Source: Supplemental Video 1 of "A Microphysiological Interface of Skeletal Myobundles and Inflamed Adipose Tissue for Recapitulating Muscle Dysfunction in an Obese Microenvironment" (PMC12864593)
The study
The authors grow 3D engineered muscle tissue from human iPSC-derived myoblasts in a collagen-based gel, anchored between two flexible PDMS pillars with wide caps and an elliptical cross-section. Some tissues are kept alone; others share medium across a Transwell for 2 days with healthy or TNF-α-treated adipocytes, with or without M1 macrophages. The authors compare how the muscle performs.

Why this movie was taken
It belongs to the electrical stimulation test on day 10. Square waves (9 V peak-to-peak, 1 Hz, 20% duty cycle) are applied through two platinum electrodes while the top surface of a pillar is filmed. Brightfield, 4x objective, greyscale, single panel, no fluorescent marker. The bright oval is probably the pillar top. Acquisition was 12.5 frames/s; the file's playback timing, and when stimulation starts or stops, are not stated. No clock or scale bar is visible. The caption does not say which culture condition is shown.

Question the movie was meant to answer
Does the pillar top move during electrical stimulation and, if so, how far, in which direction and with what timing?

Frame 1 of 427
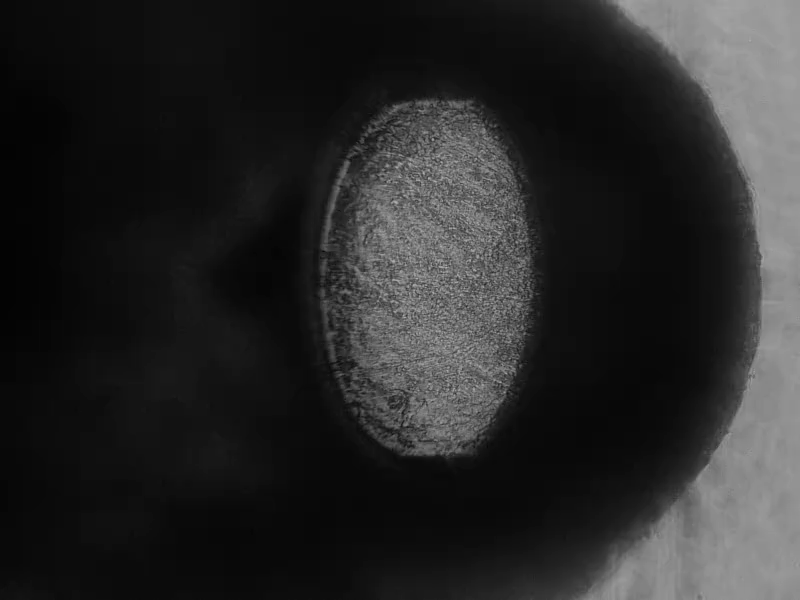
The engineered muscle wraps one end around an elastic PDMS pillar: the opaque mass encircling the oval is probably dense collagen gel packed with iPSC-derived muscle cells, which block the transmitted light, while the clear pillar lets it through. The tissue ends in a rounded margin on one side and continues out of view on the other, presumably toward the second pillar. The oval's short axis lies along that line, so the pillar should bend most easily in the direction the muscle pulls.

In skeletal muscle generally, a field pulse depolarises the myotube membrane, the sarcoplasmic reticulum releases calcium, and myosin pulls on actin until calcium is pumped back. Here, synchronous shortening should draw the pillar inward, and its elasticity should restore it as the muscle relaxes. Pulses of 200 ms each second test whether the myotubes are excitable, strong enough to bend the pillar, and quick enough to relax between pulses.

At this moment, the tissue is intact and closely surrounds the pillar. Cells and matrix probably already hold steady tension, and the bright inner rim of the oval might reflect a slight tilt, though optics could also produce it. One frame cannot distinguish rest from contraction, so this position is only a provisional reference.

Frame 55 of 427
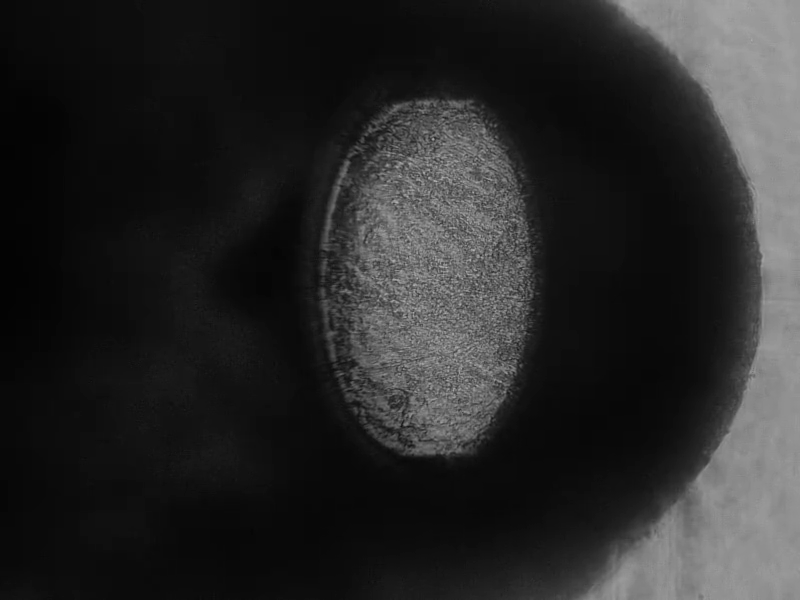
The muscle and pillar stay in mechanical balance over this interval, with no resolvable twitch. The pillar top keeps its position and outline, and the tissue's rounded outer margin stays in place around it. Any standing tension from cells and collagen is therefore probably matched by the pillar's elastic resistance, with no detectable creep or slippage. This makes the first position a better resting reference, though a sustained contraction would also look still.

The file holds each acquired image for about five frames, so at 12.5 images/s this interval lasts only about 0.9 s, less than one full 1 Hz period. The simplest guess is that this is a baseline before pulsing, or simply the wait before the next pulse. Alternatively, a pulse may be failing to excite enough myotubes, excitation may couple poorly to calcium release, or the force may be too small to bend the pillar visibly. Stillness this short cannot separate these or show that the muscle is weak.

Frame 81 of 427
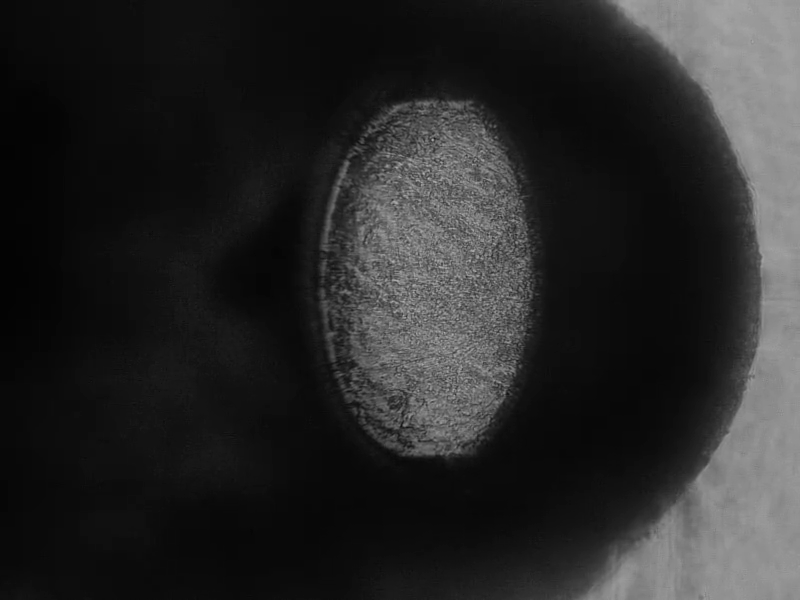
The muscle is still not visibly shortening: the pillar top and the tissue's free outer margin hold their positions, so cell and matrix tension and the pillar's elastic resistance remain balanced. Each acquired image is held for about five file frames, so this stretch adds about 0.4 s and brings the quiet period to roughly 1.4 s. That is longer than one 1 Hz period, and no twitch of more than a fraction of a percent of the oval's short axis interrupts it.

The stillness gives only weak evidence against spontaneous beating. Cultured myotubes in other systems can twitch unprompted, and here none does so strongly enough to bend the pillar, but a slow spontaneous rhythm could have its quiet phase in so short a window. A baseline before stimulation remains the simplest guess, while unresponsive or weak muscle cannot be excluded.

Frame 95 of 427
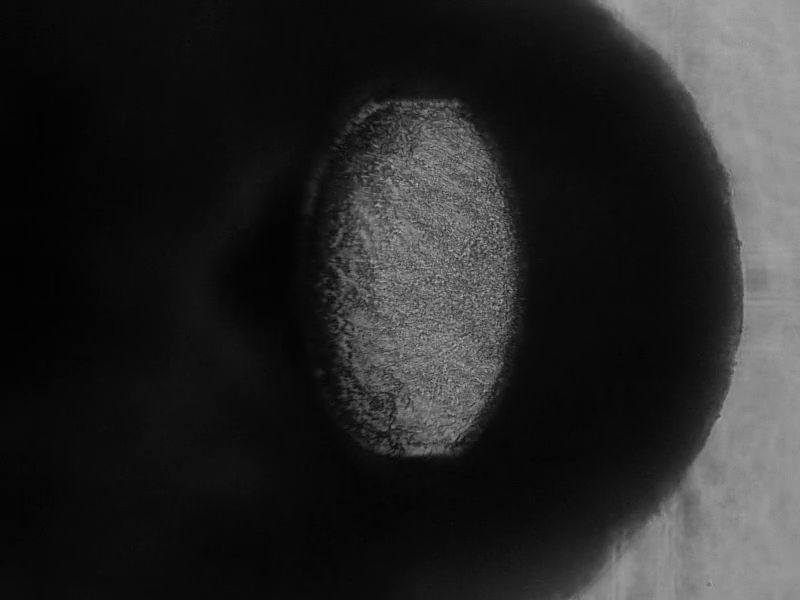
The muscle is now pulling the pillar inward along the tissue's long axis, toward the presumed second pillar. The pillar top and the tissue's free margin move together by about 8–9% of the oval's short axis, so the gel grips the pillar. A shadow deeper in the tissue barely moves, arguging against stage drift, and the bright inner rim fades, consistent with the pillar tilting.

The pull starts at about frame 85 and builds without reversal over three successive acquired images, by roughly 4%, 3–4% and 1%. The apparent pauses between these steps are only images held for about five file frames. At 12.5 images/s the rise takes about 0.2 s, somewhat slower than the 0.11 s time to peak of twitches in mature iPSC-derived engineered muscle (PMC9745484). A single twitch fits this speed; a 200 ms pulse could prolong calcium release, and young myotubes may build force slowly. Probably the field has begun exciting the myotubes, but spontaneous contraction or a passing mechanical disturbance remain possible, and pulse locking is not yet shown.

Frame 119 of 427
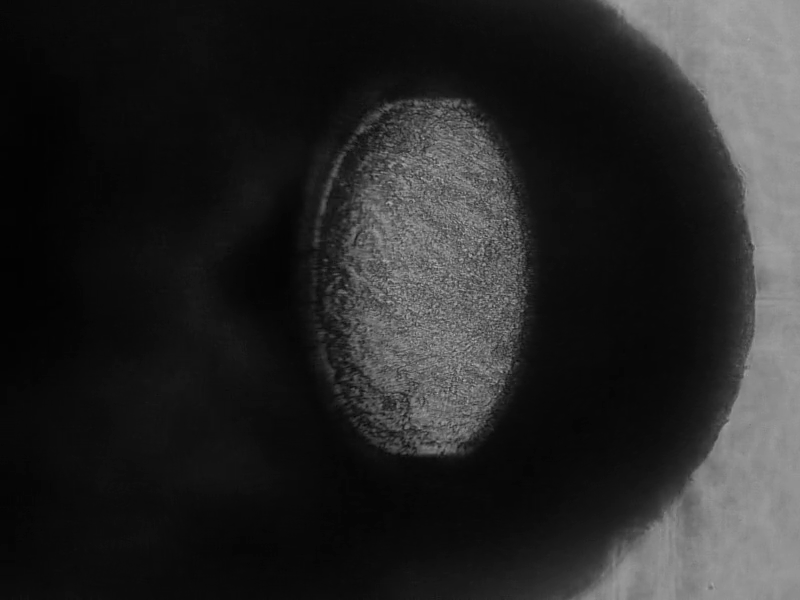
The muscle is now relaxing: its pull falls, and the bent pillar's stored elastic energy draws the tissue outward. The return begins with the next acquired image after the greatest pull, so the muscle shows no resolvable hold. The pillar top and free margin return together by about 5% of the oval's short axis, recovering nearly two thirds of the pull, and the brightening inner rim fits reduced tilt. This recoil argues against slippage or permanent gel compaction as the main cause of the earlier movement.

The return is smooth and still incomplete. With each image held for about five file frames, 12.5 images/s puts half of it within about 0.3 s of the peak. Other iPSC-derived engineered muscle takes about 0.15 s to half-relax after longer maturation (PMC9745484), so this muscle is slower but within reach of a single twitch. Slow calcium reuptake is a probable cause: in cultured human myotubes, calcium decays about six times more slowly than in adult fibres (PMC4545874). Viscoelastic collagen may add lag. Less than 1 s has passed since onset, so a next 1 Hz response is not yet due; a spontaneous contraction or an outside disturbance remains possible.

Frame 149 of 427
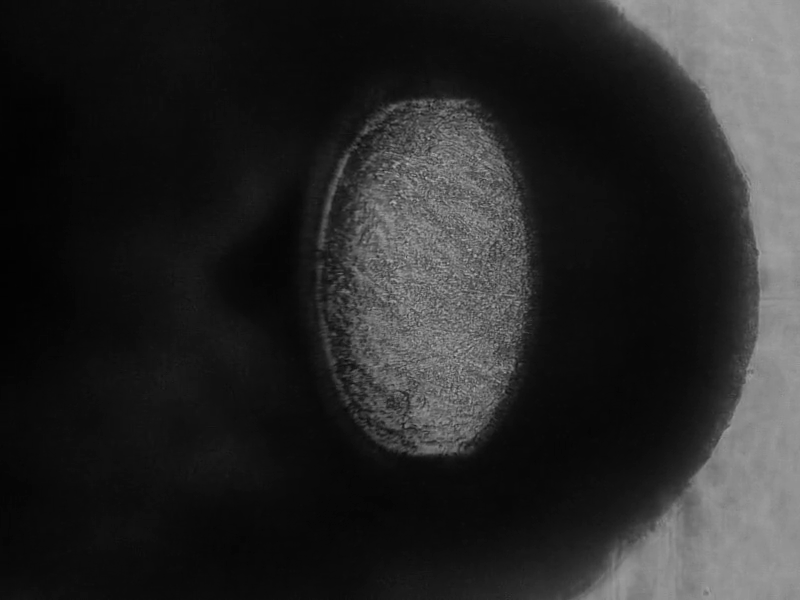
The muscle is in the late, slow tail of relaxation, letting the pillar creep back toward its resting position. The pillar top and free margin drift outward together by only about 2% of the oval's short axis, so the gel still holds the pillar. Added to the earlier recoil, this recovers more than four fifths of the pull; an inward offset of about 1% remains.

The return is slower than before. Probably most cross-bridges have already detached, and the remaining lag comes from viscoelastic flow of collagen and fluid, or from a few myotubes still clearing calcium. Position alone cannot separate these.

No inward twitch interrupts the drift. Allowing for the held images, the interval lasts about 0.5 s, and only about 1.1 s has passed since the pull began. At 1 Hz the next response would therefore be due just about now, so its absence so far does not count against pacing. An isolated spontaneous contraction or a passing disturbance remains possible; a second, similar pull would help decide.

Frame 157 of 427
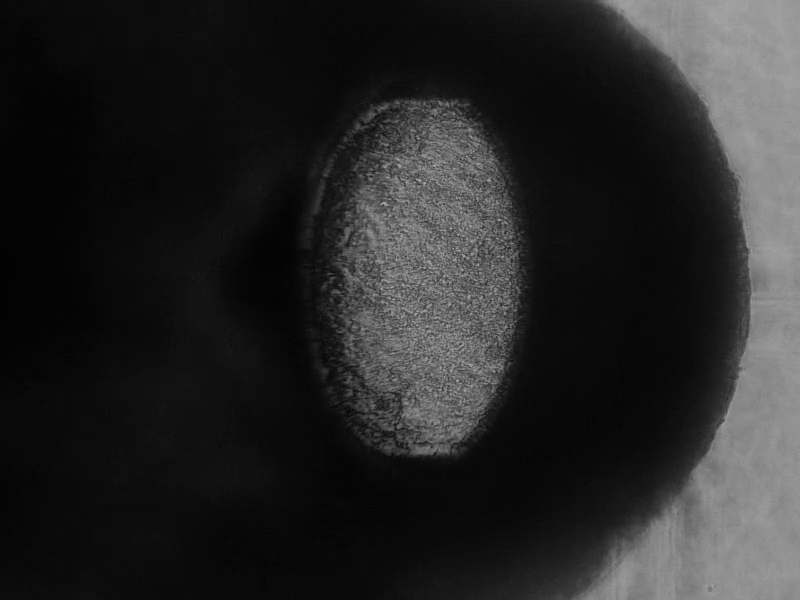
The muscle is contracting again, pulling the pillar inward along the same long axis before it had fully relaxed. The pillar top and free margin move together by about 4–5% of the oval's short axis, and the bright inner rim dims as in the first pull, consistent with renewed tilt. The pull begins at about frame 152, and nearly two thirds of it appears in the first new image, with the rest in the next.

Myotubes have therefore probably been re-excited, releasing calcium for new cross-bridge cycling. Because the previous pull had left an offset of about 1%, the pillar now sits nearly 6% inward, still short of the first pull's extent.

Recurrence weakens the idea of an isolated contraction or passing disturbance. The two onsets lie 67 file frames apart, which is only 14 acquired images because each is held for about five frames. At 12.5 images/s that is about 1.1 s, close to the 1 s between pulses, so one twitch per pulse is now the simplest reading. One interval cannot exclude spontaneous activity; more are needed to test for a regular rhythm.

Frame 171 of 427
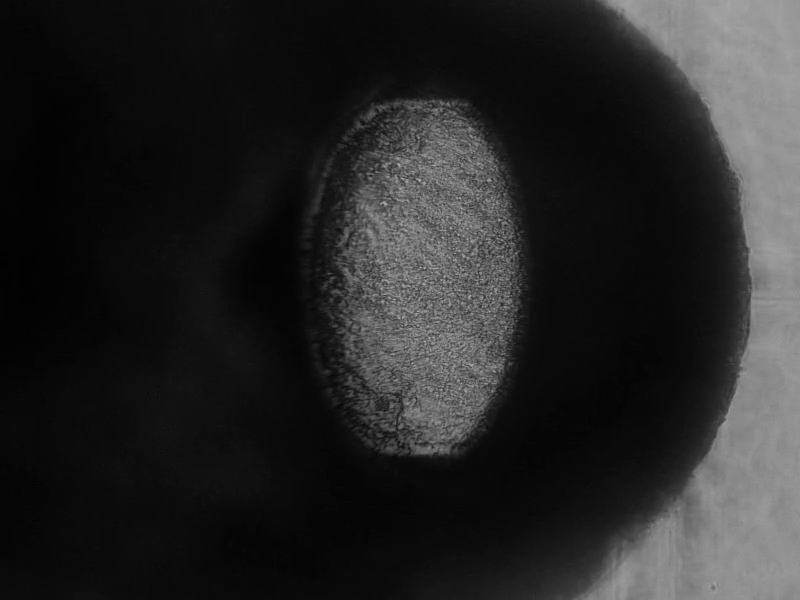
The muscle is holding most of its second pull, so contractile force and the pillar's elastic recoil stay nearly balanced. The pillar top gains a last fraction of a percent of the oval's short axis and then loses about as much. The outward creep at the tissue margin toward the end is under about 1%, and the inner rim has not brightened as it did during the first recoil. Relaxation may be starting, but it has not clearly begun.

The first pull had no such hold: it started to return at once and lost about a third of its extent over the same number of file frames. Probably calcium remains high enough, or cross-bridges detach slowly enough, to sustain force here. The weaker elastic recoil at this smaller deflection could also slow the return.

The hold spans about three acquired images, roughly 0.24 s at 12.5 images/s, and ends about 0.3 s after this pull began. If the pulse began with the pull, force outlasts its 200 ms slightly, as expected when calcium clearance lags behind excitation. No further response is due yet at 1 Hz.

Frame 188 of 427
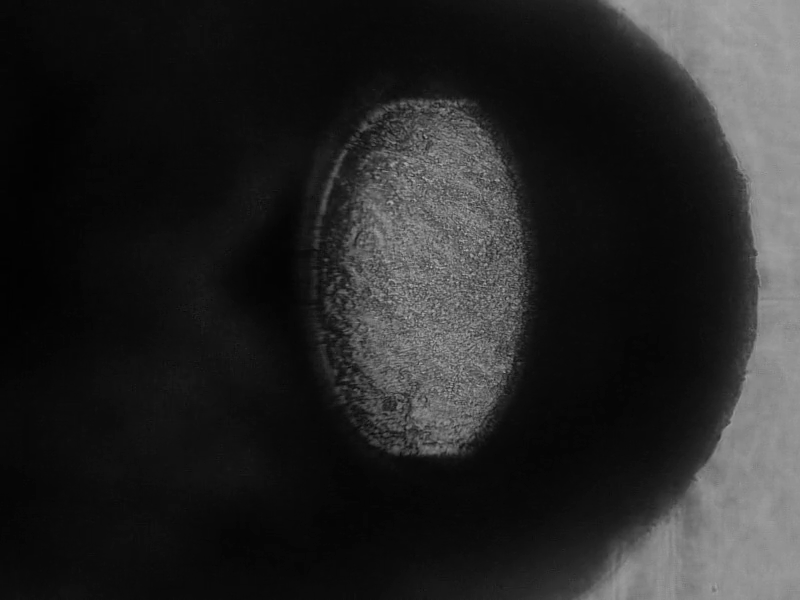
The muscle is now clearly relaxing from its second pull, and the pillar's elastic recoil is drawing the tissue outward again. The pillar top returns by about 3% of the oval's short axis while the inner rim brightens, as expected if tilt decreases. About half of the roughly 6% inward offset is recovered, so the long hold was a delay before relaxation rather than a lasting contracture. The free margin is now slightly ahead of the pillar, with nearly three quarters of its own shift recovered, whereas both had returned in step after the first pull. The gel behind the pillar therefore probably deforms a little instead of moving as a rigid collar.

The return is gradual, with no inward twitch. The recoil is slower in absolute terms than after the first pull, but the fraction recovered over a similar time is comparable. That fits a relaxation whose speed scales with the stored deflection: falling cross-bridge force, probably as calcium is cleared, with viscoelastic drag from the collagen.

Allowing for held images, this takes about 0.3 s and ends about 0.6 s after the pull began, so no new response is due at 1 Hz. Two pull-and-release cycles now support repeated contraction, and their 1.1 s spacing is compatible with pacing without proving it.

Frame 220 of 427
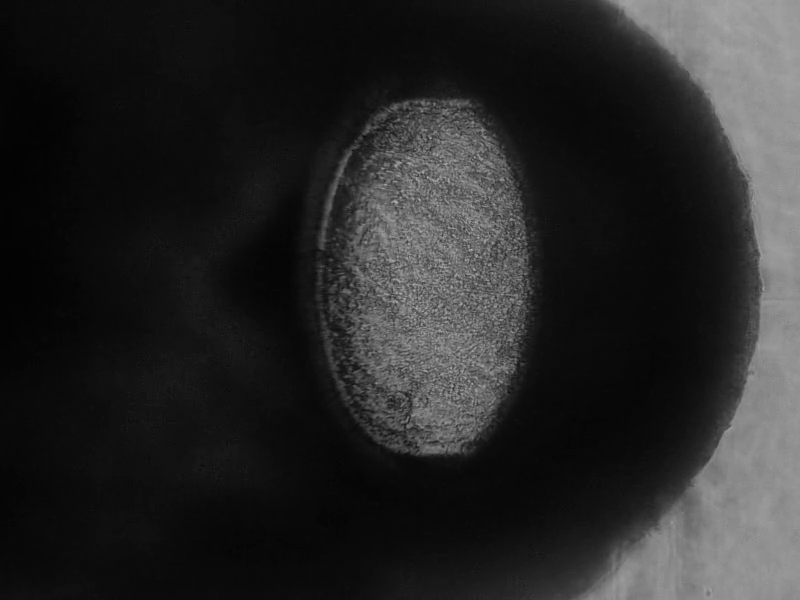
The muscle has entered the slow tail of its second relaxation, and the pillar creeps further outward as the remaining pull fades. The pillar top moves by about 2% of the oval's short axis and the free margin, already ahead, by about 1%. Both end with an inward offset of only about half a percent, at the limit of resolution. The second pull has therefore been nearly undone, which weakens the idea that each contraction leaves lasting gel compaction.

This drift resembles the tail after the first pull in size and speed, as expected if the same processes, probably residual calcium clearance and viscoelastic recovery of collagen, set the late return each time.

No new inward pull appears. Allowing for images held over about five file frames, this lasts about 0.5 s. By its end, 68 file frames, or about 1.1 s, have passed since the second onset, against 67 between the first two, so a regular rhythm would predict a third pull at once.

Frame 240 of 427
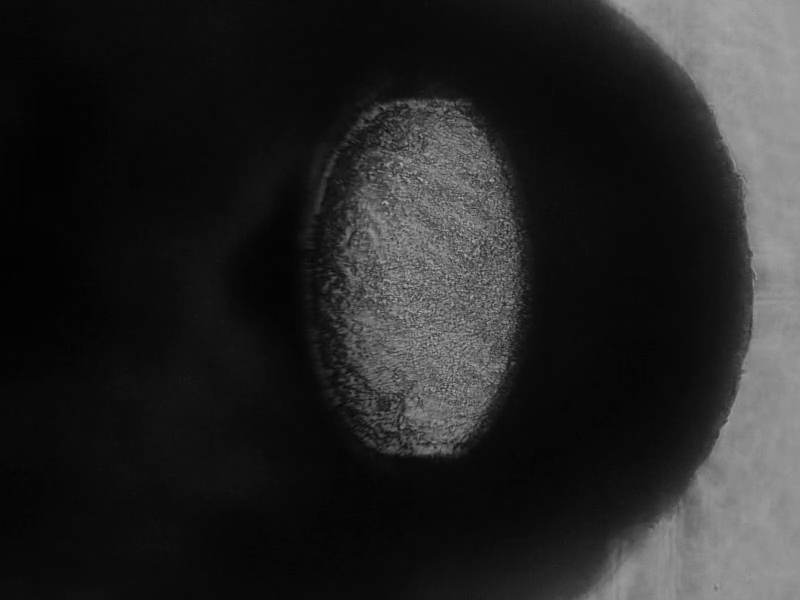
The muscle has contracted a third time, drawing the pillar inward just after its slow outward creep. The pillar top moves by about 4.5–5% of the oval's short axis and the free margin by slightly less, while the inner rim dims. Roughly 60% of the movement appears in the first new image, at frame 221, and the peak comes two images later, about 0.2 s after onset. The muscle then holds that position almost unchanged, probably while calcium and attached cross-bridges sustain force.

This pull resembles the second in excursion and in its rise-and-hold shape, whereas the first was nearly twice as large. The rested muscle may have responded more strongly at first.

The third onset came when a regular rhythm predicted, 69 file frames after the second against 67 before, so random spontaneous twitching is less likely. Because each acquired image is held for about five file frames, both intervals are about 1.1–1.2 s at 12.5 images/s, close to the 1 s pulse period. Pacing is therefore more plausible, although regular spontaneous activity remains possible.

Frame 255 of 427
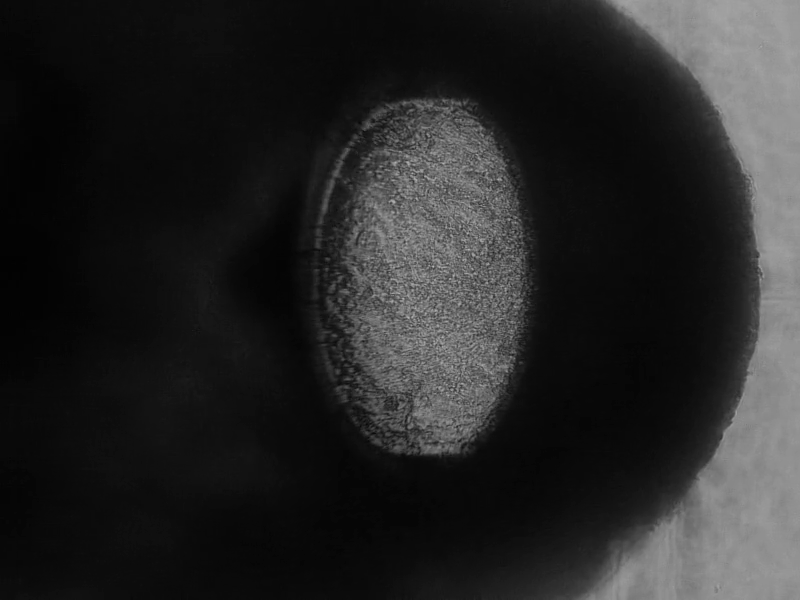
The muscle has ended its third hold and is relaxing, so the pillar's stored elastic energy draws the tissue outward again. The pillar top returns by about 3% of the oval's short axis while the inner rim brightens, as in both earlier releases, and of its roughly 5% offset about 2% remains. The free margin is already almost back at rest, so it again leads the pillar, and the gel between them probably deforms. The recoil gathers speed over the first images and shows no slowing yet, as expected if force is still falling while cross-bridges detach, probably as calcium is cleared.

The release starts about 20 file frames after this pull's onset, close to the second cycle's timing. A repeatable contraction duration suggests that the same excitation event recurs, which an external disturbance would not easily mimic. With each acquired image held for about five file frames, that delay is about 0.3 s, so relaxation starts roughly 0.1 s after a 200 ms pulse that began with the pull would end. A fourth pull around frames 285–295 would strengthen the case for regular rhythm, though not prove field control.

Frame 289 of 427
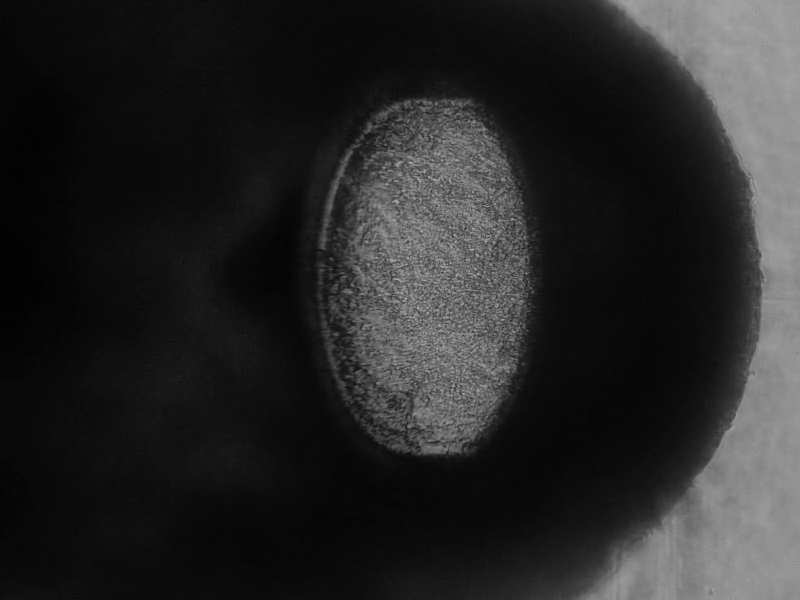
The muscle has passed through the slow tail of its third relaxation, letting the pillar's stored elastic energy carry it back to rest. The pillar top drifts outward by about 2% of the oval's short axis, mostly in the first half of the interval, while the inner rim brightens further. The free margin had almost finished its return and moves little. No inward offset can now be resolved, so this pull, like the second, is undone. That supports reversible contraction rather than progressive gel compaction. The slowing creep probably reflects the last cross-bridges detaching and viscoelastic recovery of the collagen.

No fourth pull is visible yet. Allowing for held images, this interval lasts about 0.6 s, and it ends 68 file frames, about 1.1 s, after the third onset. The earlier intervals were 67 and 69 frames, so the next pull is due now, and the rhythm is neither confirmed nor broken.

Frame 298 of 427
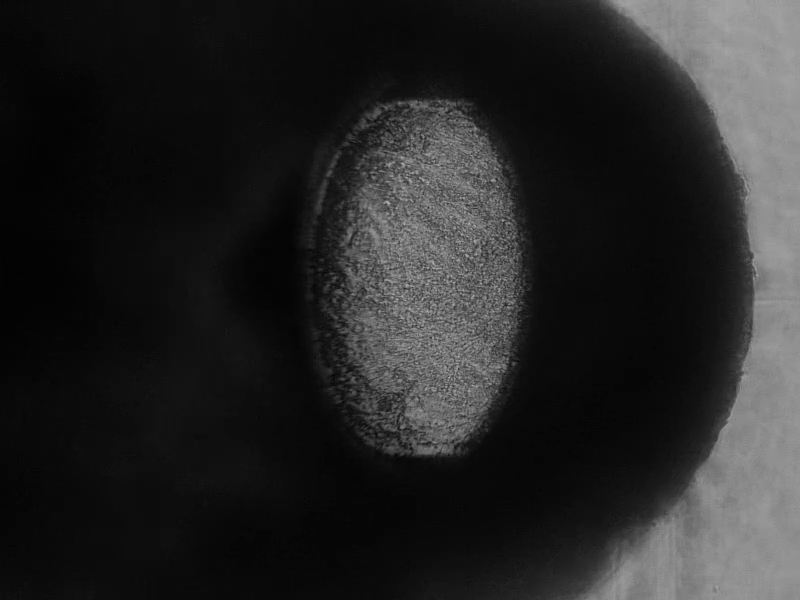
The muscle has started its fourth contraction, again pulling the pillar inward from rest. The pillar top moves by about 4–4.5% of the oval's short axis and the free margin by about 3.5%, while the inner rim dims. Roughly 60% of the shift appears in the first new image, at frame 293, and the rest in the next, with no reversal. Re-excited myotubes are probably releasing calcium and forming new cross-bridges faster than the pillar's recoil can oppose them.

The excursion nearly matches the third pull at the same stage, so the muscle shows no clear fatigue or potentiation after its larger first response.

This onset falls in the predicted window, 72 file frames after the third, against 67 and 69 before. With images held for about five frames, these intervals are 14–15 acquired images, or about 1.1–1.2 s at 12.5 images/s. Such regularity near the 1 s pulse period favours one response per pulse over random twitching, although a spontaneous rhythm remains possible without a stimulus trace.

